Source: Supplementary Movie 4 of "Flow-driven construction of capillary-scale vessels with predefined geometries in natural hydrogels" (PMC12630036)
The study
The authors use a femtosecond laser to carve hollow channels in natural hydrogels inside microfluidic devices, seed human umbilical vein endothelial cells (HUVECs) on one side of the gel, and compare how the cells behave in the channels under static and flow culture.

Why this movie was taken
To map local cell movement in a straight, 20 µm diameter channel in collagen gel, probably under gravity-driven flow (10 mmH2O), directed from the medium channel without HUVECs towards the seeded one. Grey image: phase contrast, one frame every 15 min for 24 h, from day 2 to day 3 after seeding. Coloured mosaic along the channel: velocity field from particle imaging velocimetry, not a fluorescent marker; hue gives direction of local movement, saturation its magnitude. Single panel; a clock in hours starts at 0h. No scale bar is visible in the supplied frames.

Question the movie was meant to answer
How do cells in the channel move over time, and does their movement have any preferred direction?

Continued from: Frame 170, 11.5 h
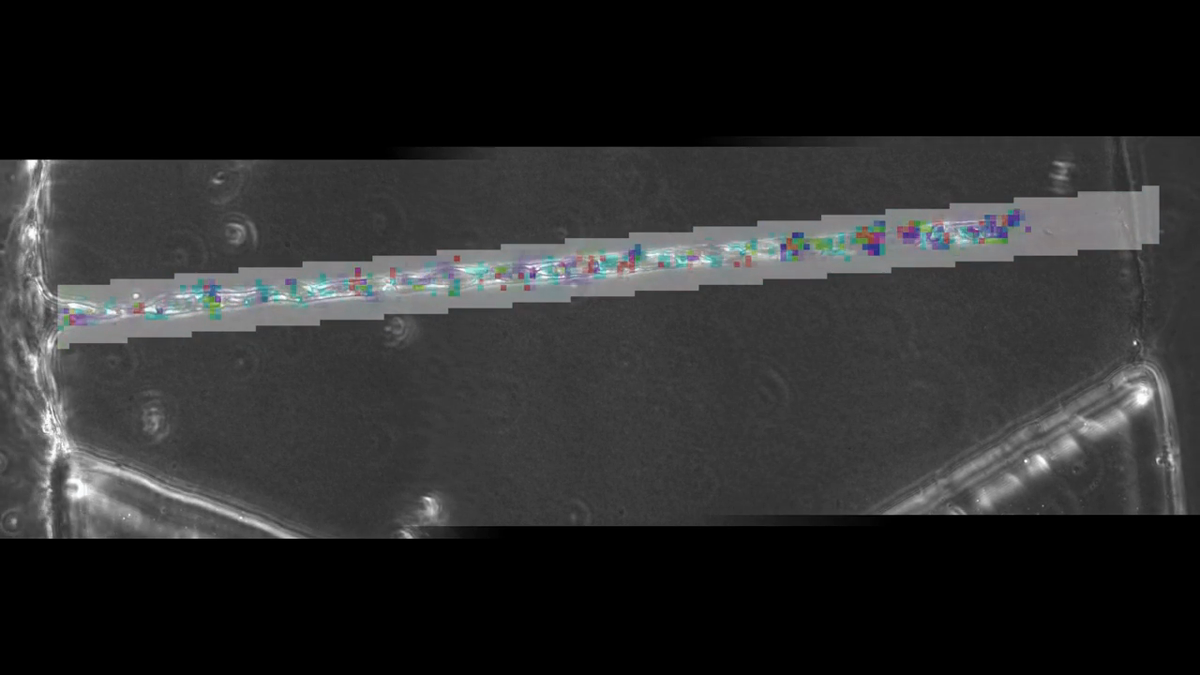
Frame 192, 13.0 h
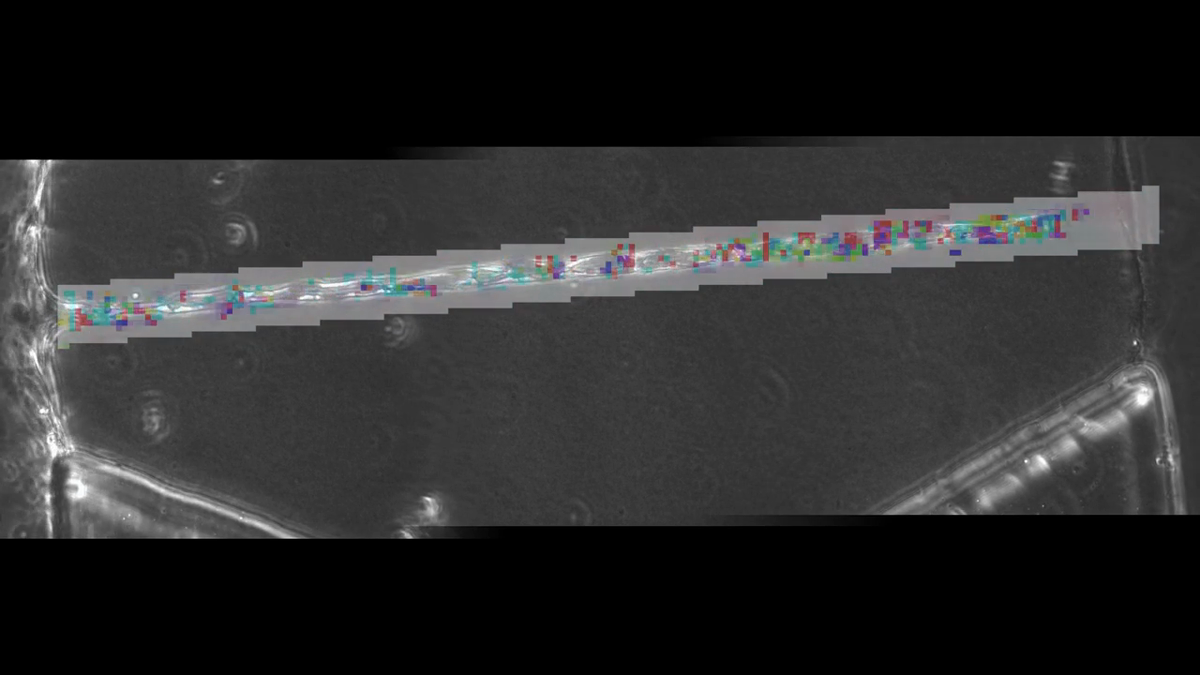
The leading endothelial cell speeds up again and is now close to the cell-free exit. A dim, thin protrusion runs ahead along one tunnel wall from about 11.8 h, and the brighter body follows, so the front gains nearly two strand widths by 13.0 h and reaches about 95% of the way across. That is roughly 25 µm/h if cells fill the tunnel. Protrusion first and body afterwards is the usual order of a migrating cell, probably Rac-driven extension followed by actomyosin contraction.

The whole chain speeds up with it. Cell outlines move toward the exit by about 4 µm/h near the mouth and 10–12 µm/h behind the leader, and strong vectors lean the same way although single patches stay mixed. The slowdown since 8 h was therefore temporary, and tightening tethers are not needed to explain it. The weak signal beyond the body at 12.0 h probably includes this thin protrusion, so it is poor evidence for either drift or pulled collagen.

Vectors crowd the mouth again at 13.0 h, and the narrow neck just inside it begins to thicken, which fits cells coming in from the gel face, though none is followed yet.

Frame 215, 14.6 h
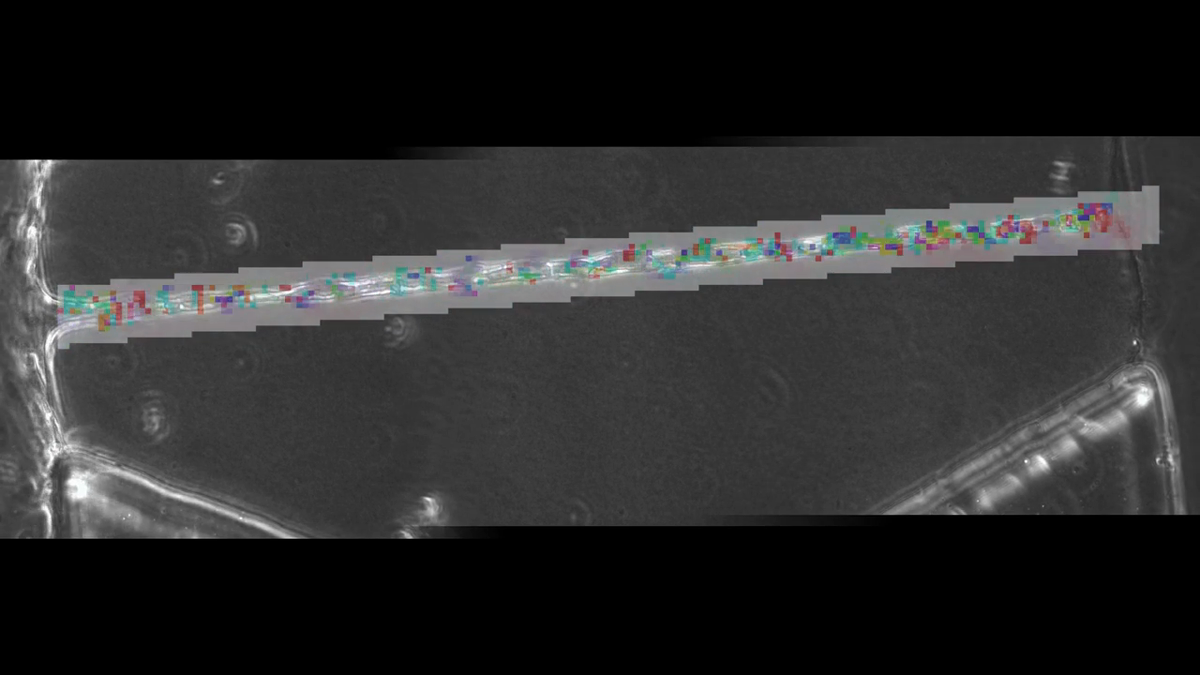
The leading endothelial cell reaches the cell-free exit and begins to pull on its rim. A thin process touches the gel edge along one tunnel wall by about 13.6 h, and the body follows by about 14.1 h; then the tip fluctuates without clear net progress, so the 25 µm/h burst has ended. Strong, mixed vectors persist there, perhaps because the wall that guided and anchored the cell is ending.

The signal between tip and exit points back toward the cell from 13.6 to 14.1 h, reverses at 14.3 h, then returns. The gel edge beside the exit bows inward over the same time, a movement that a tracking edge effect cannot produce. The leader is therefore pulling collagen toward itself and partly releasing it, which replaces my earlier preference for drift at this place.

At the mouth, cells form a smooth, taut band curving from the gel face along one tunnel wall, clear by 13.8 h and thicker later. The strand's neck just inside fills out to its former width by about 14.3 h, so cells have probably moved in from the seeded side. Farther along, the followers keep advancing toward the exit at several micrometres per hour.

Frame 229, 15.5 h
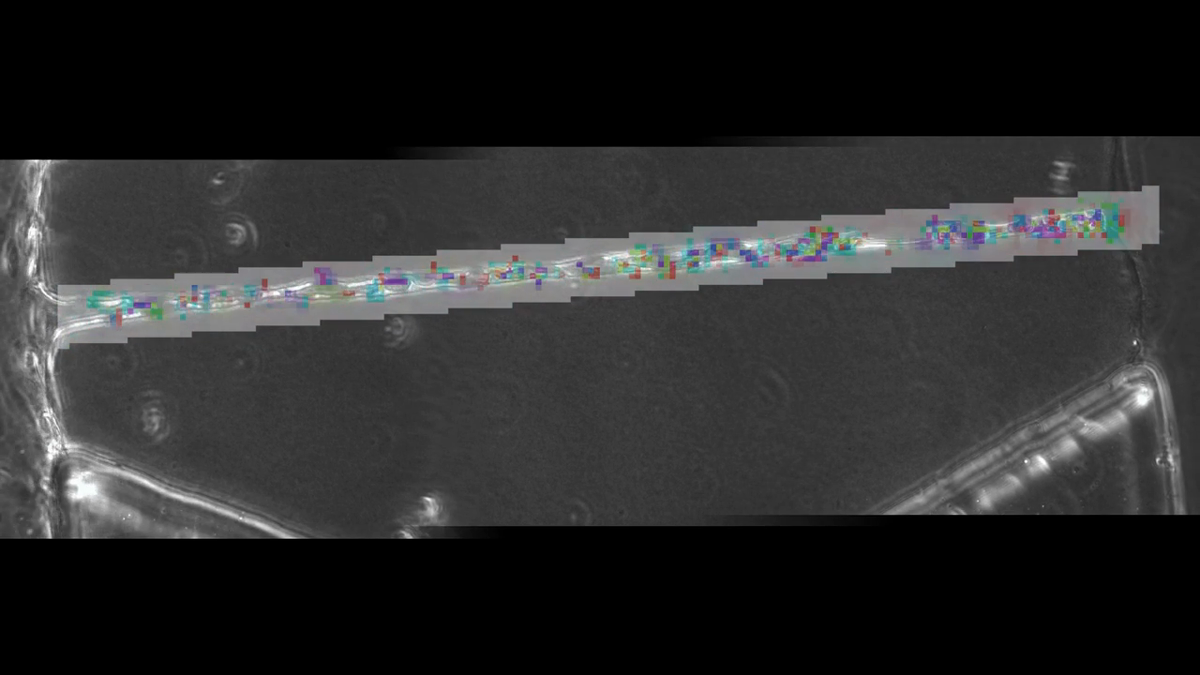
The leading endothelial cell is holding at the exit rim and pulling it inward rather than crossing it. Its tip advances slightly, slips back, then regains that position by 15.4 h, with vectors still strong and mixed. At 15.5 h a like-directed group at the extreme tip points toward the exit while the gel beyond points back toward the cell. Protrusion and traction on the rim probably act together, and the gel edge beside the exit remains bowed inward.

Behind it, the followers advance faster than at any earlier time, several of them at 10 µm/h or more if cells fill the tunnel, so the chain is closing on a leader that has stopped. Even so, the strand thins to a slender, quiet stretch almost 80% of the way across by 15.5 h, with active cells on either side. Neighbours may be pulling apart, or one cell may be stretching between them.

At the mouth, the entrance widens: bright edges follow both walls, half again as far apart as at 12 h, with a darker space between them at 15.5 h. Cells may be lining an open entrance, though a lumen cannot be confirmed. Activity on the band peaks around 15.1 h and fades.

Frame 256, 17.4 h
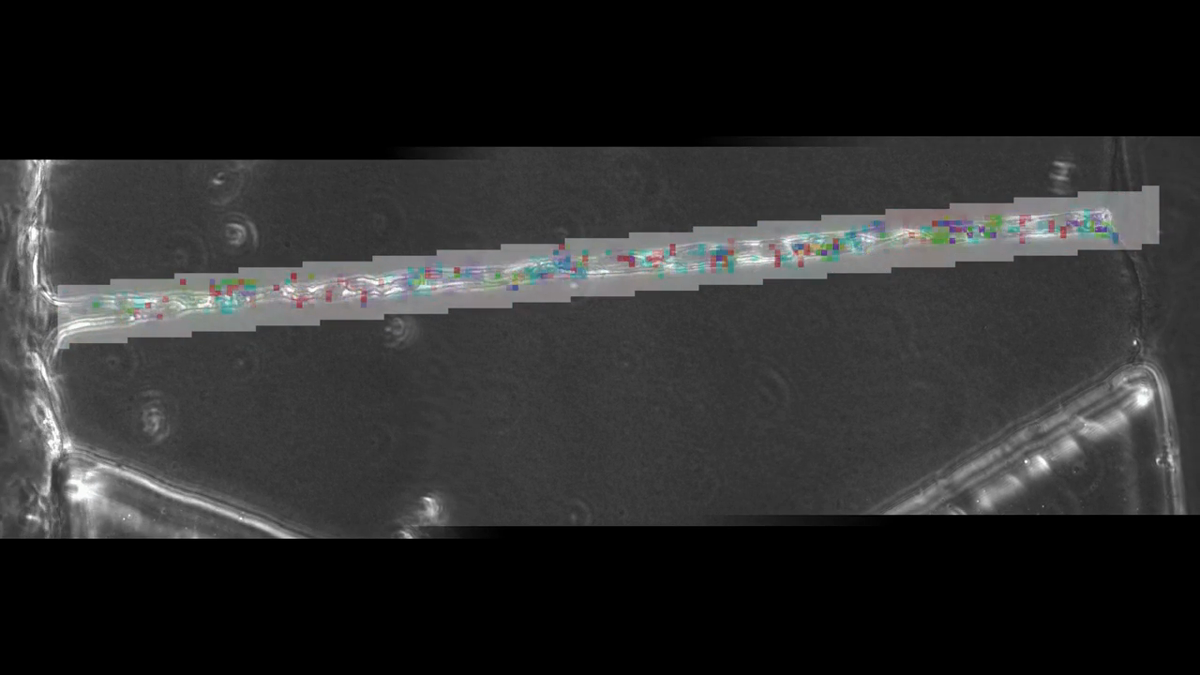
The leading endothelial cell has stopped advancing at the exit and is drawing the gel edge toward it, while the cells behind keep moving up. The extension I suggested at 15.5 h was not sustained: by 15.8 h the tip's vectors have changed direction, and by 16.2 h it sits slightly further back, then fluctuates without net gain. The gel edge bows inward most in this interval, by about a third of a tunnel width even one tunnel width to the side of the exit. That is direct evidence that contraction at the front loads the collagen, and it helps explain the halt: the leader moves its anchorage instead of itself. By 17.4 h the front is refractile with fewer strong vectors.

Followers in the front half of the chain advance at about 12–14 µm/h if cells fill the tunnel. The slender stretch travels toward the exit with them and remains linked by a thin process.

Near the mouth, a bright cell against one wall moves into the tunnel by about a tunnel width, so cells are entering behind the chain. Bright outlines run along both walls with grey spaces between, fitting an early lining, but broad cell bodies could look the same and no lumen is confirmed.

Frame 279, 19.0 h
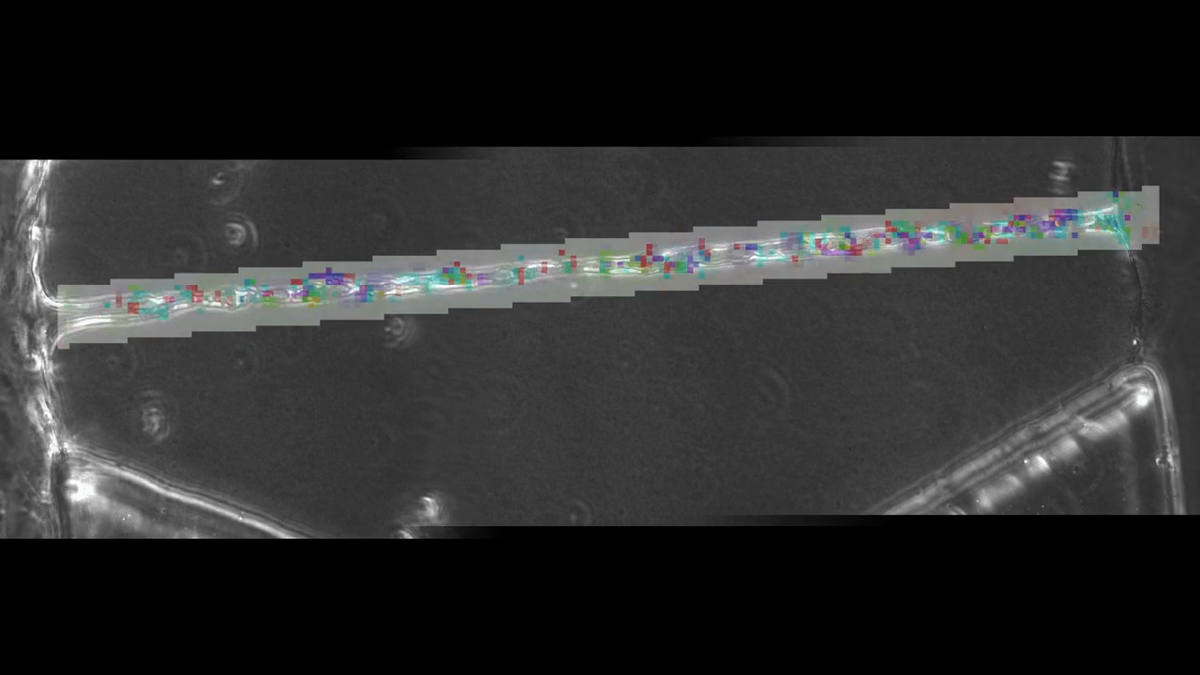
The leading endothelial cell is active again and begins to spread at the edge of the cell-free exit. This revises my reading that it had stopped: strong vectors reach the gel edge by 18.1 h, thin out by 18.7 h, then form a wide fan at 19.0 h that points almost wholly toward the exit. There the tip itself flares as fine bright lines, and the bowed gel edge starts to relax outward. Freed from the narrow wall, the cell is probably extending a broader lamella along the gel rim, which would spread its pull over more collagen. Directions at the tip break up at 18.4 h, so protrusion and retraction may still alternate, and no cell body has crossed.

The slender link behind the front group is giving way. It lengthens to over one strand width by 18.4 h, reduced to fine dark strands, and the follower's end becomes compact and bright. The followers still move toward the exit, but more slowly than before.

At the mouth, bright edges persist along both walls with a quieter space between, while cells inside continue to shift inward. On the seeded face, a cell beside the mouth becomes compact by 18.1 h, and faint streaks appear in the nearby gel, possibly collagen under traction or fine sprouts.

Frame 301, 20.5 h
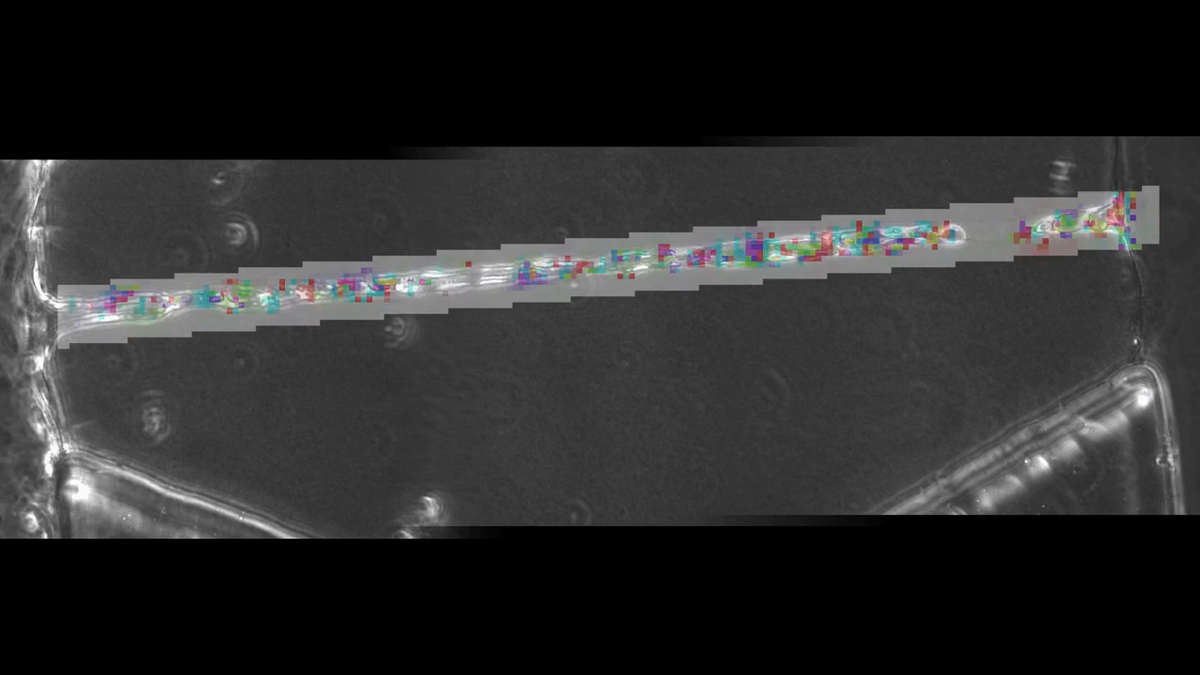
The leading endothelial cell separates from its followers while spreading at the cell-free exit. The link behind its group thins further by 19.4 h, an empty space opens around 20.0 h, and by 20.5 h that gap is about two strand widths long. My earlier argument against separation was therefore wrong: the break forms at the same slender stretch, which has travelled toward the exit with the cells on either side of it.

The front follower becomes a bright, rounded end by 20.2 h and slips back by about half a strand width, as expected if its tether let go and its cortex contracted, and as happened around 6.4 h. Meanwhile the leader keeps its flared grip on the gel rim, with strong mixed vectors at 20.5 h, but does not cross. Opposed pulls on a weakened VE-cadherin junction or a thin tail probably caused the break; a loss of collagen adhesion by the follower could contribute.

On the seeded face, a faint streak into the gel sharpens into a persistent thin line, consistent with a fine sprout or strained collagen. Near the mouth, a bright cell keeps sliding inward along one wall. Apart from the recoiling end, the followers still creep toward the exit.

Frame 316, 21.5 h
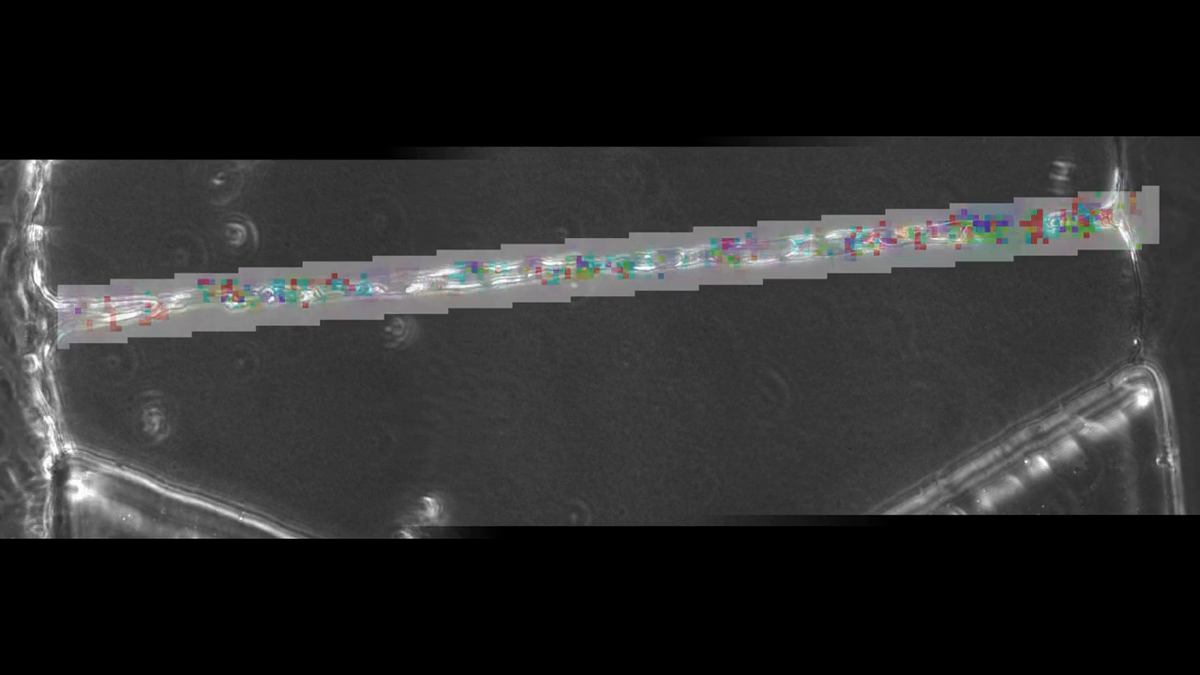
The leading endothelial cell is now leaving the tunnel, gripping the outer gel face, while the cells on either side of the gap touch only briefly. A short extension appears at the rim by 21.0 h, and by 21.5 h bright arms run both ways along the cell-free face, giving a T-shaped front. The earlier flare was probably the start of this spreading: integrins offered a continuous collagen edge let the lamella turn along the gel rather than into fluid. Its body still lies in the exit, so passage is only partial.

The follower's rounded end becomes blunt and then pointed by 21.2 h, so its recoil was brief, and processes from both sides nearly bridge the gap then. By 21.5 h the leader's rear has drawn toward the exit and the gap is open again, almost two strand widths long, with strong vectors and faint strands across it. Renewed Rac-driven protrusion is probable, but a lasting VE-cadherin junction was not made.

Near the mouth, vectors become sparse, yet the bright cell along one wall goes on moving inward. The followers advance toward the exit at a few micrometres per hour, faster near the front; this is upstream if flow is as inferred.

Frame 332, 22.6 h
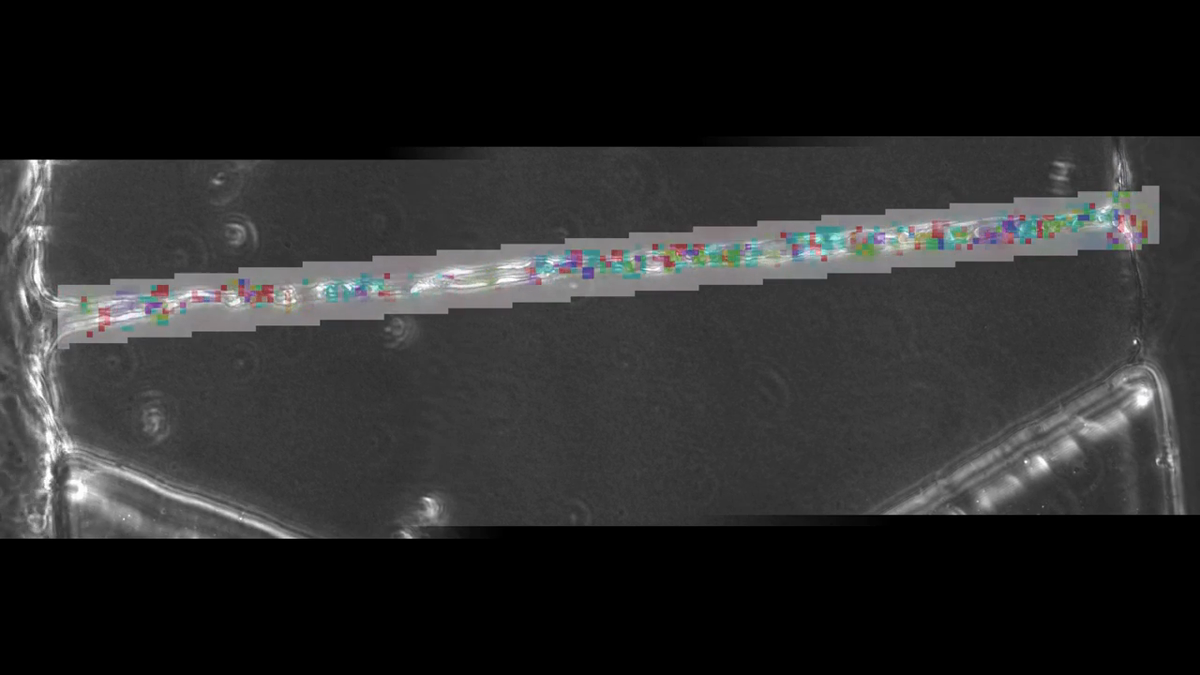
The leading endothelial cell anchors itself around the exit rim, and the strand now spans the tunnel from seeded to cell-free side. By 21.7 h a smooth, bright arc curves from the tunnel onto one side of the outer gel face. By 22.6 h the other side of the rim is bright too, with strong vectors where the cell meets the face. It is probably redistributing adhesions and tension between its two arms, and much of its body still appears to lie in the exit.

The followers have filled the former gap with bright, continuous processes by about 22.0 h. They did so by moving forward: the front half of the chain advances at roughly 6–12 µm/h if cells fill the tunnel, while cells near the mouth move little. Contact is likely, though junctions cannot be seen.

Near the mouth, the bright cell on one wall has slid more than a tunnel width inward since about 19.7 h, so cells are still entering and rearranging behind the lining-like edges. A cell on the seeded face beside the mouth turns compact and bright at 22.0 h, then dims by 22.6 h without traceable entry. Single vectors remain mixed, but the chain's net movement is still toward the exit.

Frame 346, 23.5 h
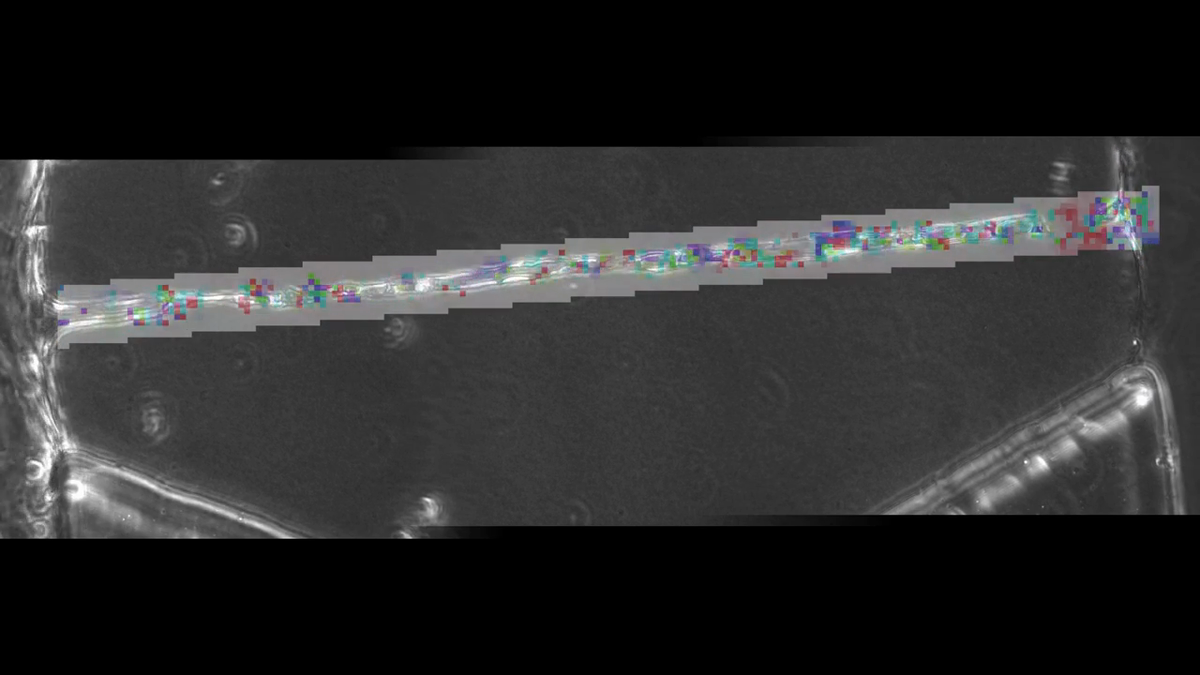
The leading endothelial cell is pulling its rear out of the tunnel onto the outer gel face, and its link to the followers breaks again, so the continuous strand I described at 22.6 h was short-lived. Its bright arm reaches further along the outer face by 22.9 h. The connection behind thins by 23.0 h, and by 23.3 h a gap opens that reaches about one and a half strand widths at 23.5 h. It opens because the leader's rear moves to the rim faster than the followers advance; their end keeps moving forward, unlike the recoil near 20.2 h. Probably the arms' adhesions to the face outcompete the tail's grip, and Rho-driven contraction draws it in.

At 23.5 h the gap's patches largely point back toward the seeded side, opposite to the withdrawing rear. Collagen springing back once the tail lets go would do this, though tracking across a vanishing cell could mislead. The arm has dimmed, perhaps by flattening or retracting.

The followers end in a fine fan, probably protruding anew, and cells in the front half of the chain advance toward the exit at several micrometres per hour while those near the mouth barely move.

